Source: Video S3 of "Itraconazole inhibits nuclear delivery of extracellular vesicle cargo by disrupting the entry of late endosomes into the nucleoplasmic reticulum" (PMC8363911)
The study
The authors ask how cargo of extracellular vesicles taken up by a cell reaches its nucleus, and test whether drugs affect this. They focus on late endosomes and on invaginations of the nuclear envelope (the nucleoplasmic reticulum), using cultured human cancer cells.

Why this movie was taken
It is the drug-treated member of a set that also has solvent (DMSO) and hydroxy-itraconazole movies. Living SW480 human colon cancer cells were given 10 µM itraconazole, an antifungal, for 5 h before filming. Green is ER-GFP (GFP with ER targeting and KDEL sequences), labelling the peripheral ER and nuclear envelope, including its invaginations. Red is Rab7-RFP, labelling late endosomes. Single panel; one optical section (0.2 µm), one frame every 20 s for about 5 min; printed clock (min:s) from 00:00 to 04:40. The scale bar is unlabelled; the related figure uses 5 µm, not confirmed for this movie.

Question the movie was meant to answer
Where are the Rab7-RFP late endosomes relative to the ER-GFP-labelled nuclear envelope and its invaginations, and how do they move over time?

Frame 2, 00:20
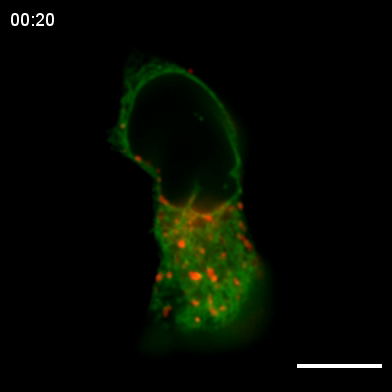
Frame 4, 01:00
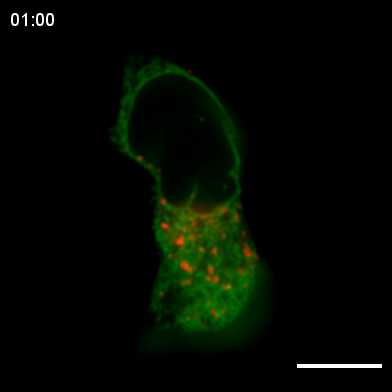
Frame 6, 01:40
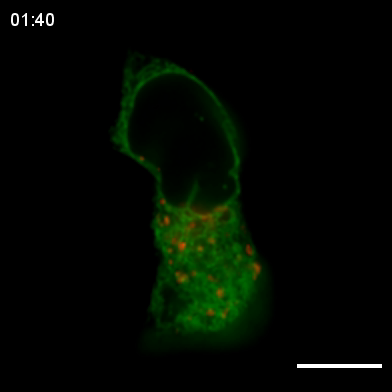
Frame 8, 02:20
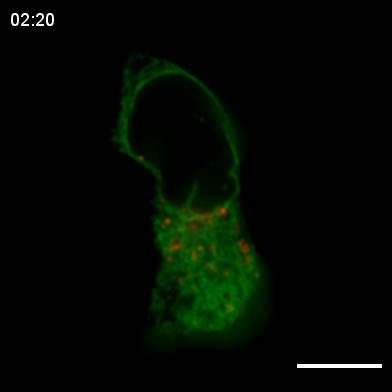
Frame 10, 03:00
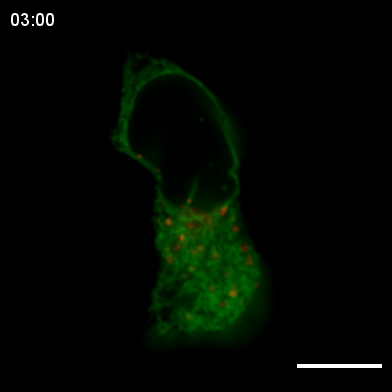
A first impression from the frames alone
The nuclear fold is visited repeatedly after 5 h of itraconazole, but never held. Seen: distinct Rab7 signal lies on the tube in six of 15 frames (2-5, 10 and 13), in three episodes separated by bare frames in which the tube itself persists. In frames 3 to 5 the spot moves steadily from just past mid-tube toward the mouth. Known: other work links itraconazole to loss of Rab7-VAP-A-ORP3 association and of endosomes from such folds. Inference: the drug may act on retention more than on access, so endosomes enter the fold and slip out because no tether captures them. Counting endosomes per fold in fixed cells would then read as exclusion. An incomplete block in this one cell, or endosomes just above or below the tube, could look the same.

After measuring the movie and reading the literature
Endosome visits occur in untreated, not itraconazole, cell
Small endosomes really do come and go along this one fold of the nuclear surface, but the paper's own figure shows that this cell is the untreated control, so the visits say nothing about how itraconazole works.

Limits first: the test the idea needs, entry and dwell measured separately in many itraconazole-treated folds in three dimensions, cannot be run on these files.

The first reader asked whether itraconazole lets late endosomes into folds of the nuclear envelope but stops them staying, because red Rab7 spots repeatedly appear on a thin green tube in one cell.

The spots are real. Measured along the tube against its flanks, 6 of 15 frames stand out (2-5, 10, 13; excess 35 to 77), against at most 4.8 on mock lines elsewhere in the nucleus. The tube persists and drift is about one pixel. The first episode is an excursion: in to about mid-tube by frame 3, back to the mouth by frame 5. The other two occupy one frame each. Red fades more than tenfold, and one section cannot tell exit from movement out of focus.

The interpretation fails on the identity of the cell. Figure 5d prints it in the control row; 6 of 6 stills match by eye. Arrowheads mark the tube at 20, 40, 60 and 80 s and not at 100 s, which is frames 2-5 followed by bare frame 6. The supplement assigns this row to Video S1, the DMSO movie. The itraconazole row is a different cell in another opened movie.

Neither usable itraconazole movie (0 of 2) shows a discrete spot on a fold, but that negative is weak. In the Figure 5d cell the same measure finds rim endosomes in frames 1-3 while the fold reads 2.4-4.5; after that it is no longer sensitive. In the high-magnification cell diffuse red on the fold is above the main movie's mock level in 14 of 15 frames; it fades along with green and forms no spot, so haze or bleed-through is likely but unproven. The exclusion by itraconazole therefore rests on the paper's own counts (Figure 5c), not on these movies. FEMX-I control and hydroxy-itraconazole movies show red at folds (2 of 2), matching Figure S5d.

The broader idea is in the paper too: the authors write 'entry and/or retention'. What remains is small: in one untreated cell, occupancy of one fold looks brief and repeated. A spot persisting through all 11 frames in the FEMX-I control argues against making that general. Seen: visits. Untested: whether the spots are inside the fold, what moves them, and any drug effect on dwell. This is accurate control behaviour, already shown in the source paper, attached to the wrong treatment.

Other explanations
1) Itraconazole permits entry but prevents retention (first reader), as shown by this cell: about 2%. It needs this cell to be drug-treated, which Figure 5d contradicts. A retention effect of the drug in general is neither shown nor excluded here.
2) Spots lie above or below the tube, not inside: about 15-20%, compatible with the best explanation. Against: they sit on the axis, elongate with it (frames 2, 13) and shift along it. For: single section.
3) Noise or bleed-through: under 2% in this movie; green barely changes while red switches 20-fold or more.
4) Red fading creates the bare frames: cannot explain frames 6-9, since frames 10 and 13 are bright later; may hide dim endosomes.
5) Author label swap: about 1-2%; figure, legend and text agree.

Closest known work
PMC8363911 (source, opened): same cell and same first episode, arrowed as control. Left over: only that frames 10 and 13 are further brief visits and that no dwell times are given.
PMC5362417 (Oncotarget 2017, passages opened): Rab7+ late endosomes in nuclear invaginations, with live imaging of EV cargo; no visit or dwell analysis in the passages read.
PMC10415338 (Nat Commun 2023, passages opened): same VAP-A/ORP3/Rab7 pathway in HIV-1 entry, drugs said to prevent docking and transport.
PMC12224920 (review 2025, passages opened): docking and dynamic entry of late endosomes, blocked by itraconazole.
PMC7563309 (review 2020): search result only. Santos 2018 J Biol Chem: cited in these papers, not opened.

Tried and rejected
Drift, noise and bleed-through in the main movie: rejected by axis/flank profile and mock axes.
Measurements that limit or go against my reading: (a) positive control in the Figure 5d itraconazole cell: the same profile on the nuclear rim finds visible endosomes in frames 1-3 (106, 28, 44; fold 4.5, 2.4, 3.3) but only 4-5 in frames 4-7, so the empty fold counts firmly in 3 frames only. Its fold leaves focus afterwards; values up to 10.9 in a check are off the fold. (b) In the high-magnification itraconazole cell, fold excess is 24.5 falling to 4.4-8.1, above the main movie's mock maximum of 4.8 in 14 of 15 frames. It declines with green (173 to 78) and shows no spot by eye, so haze or bleed-through is likely, but faint Rab7 there is not excluded.
Movies were identified by content because folder names do not follow video numbers. A folder other6 was listed in /data but refused by the viewer and not used.

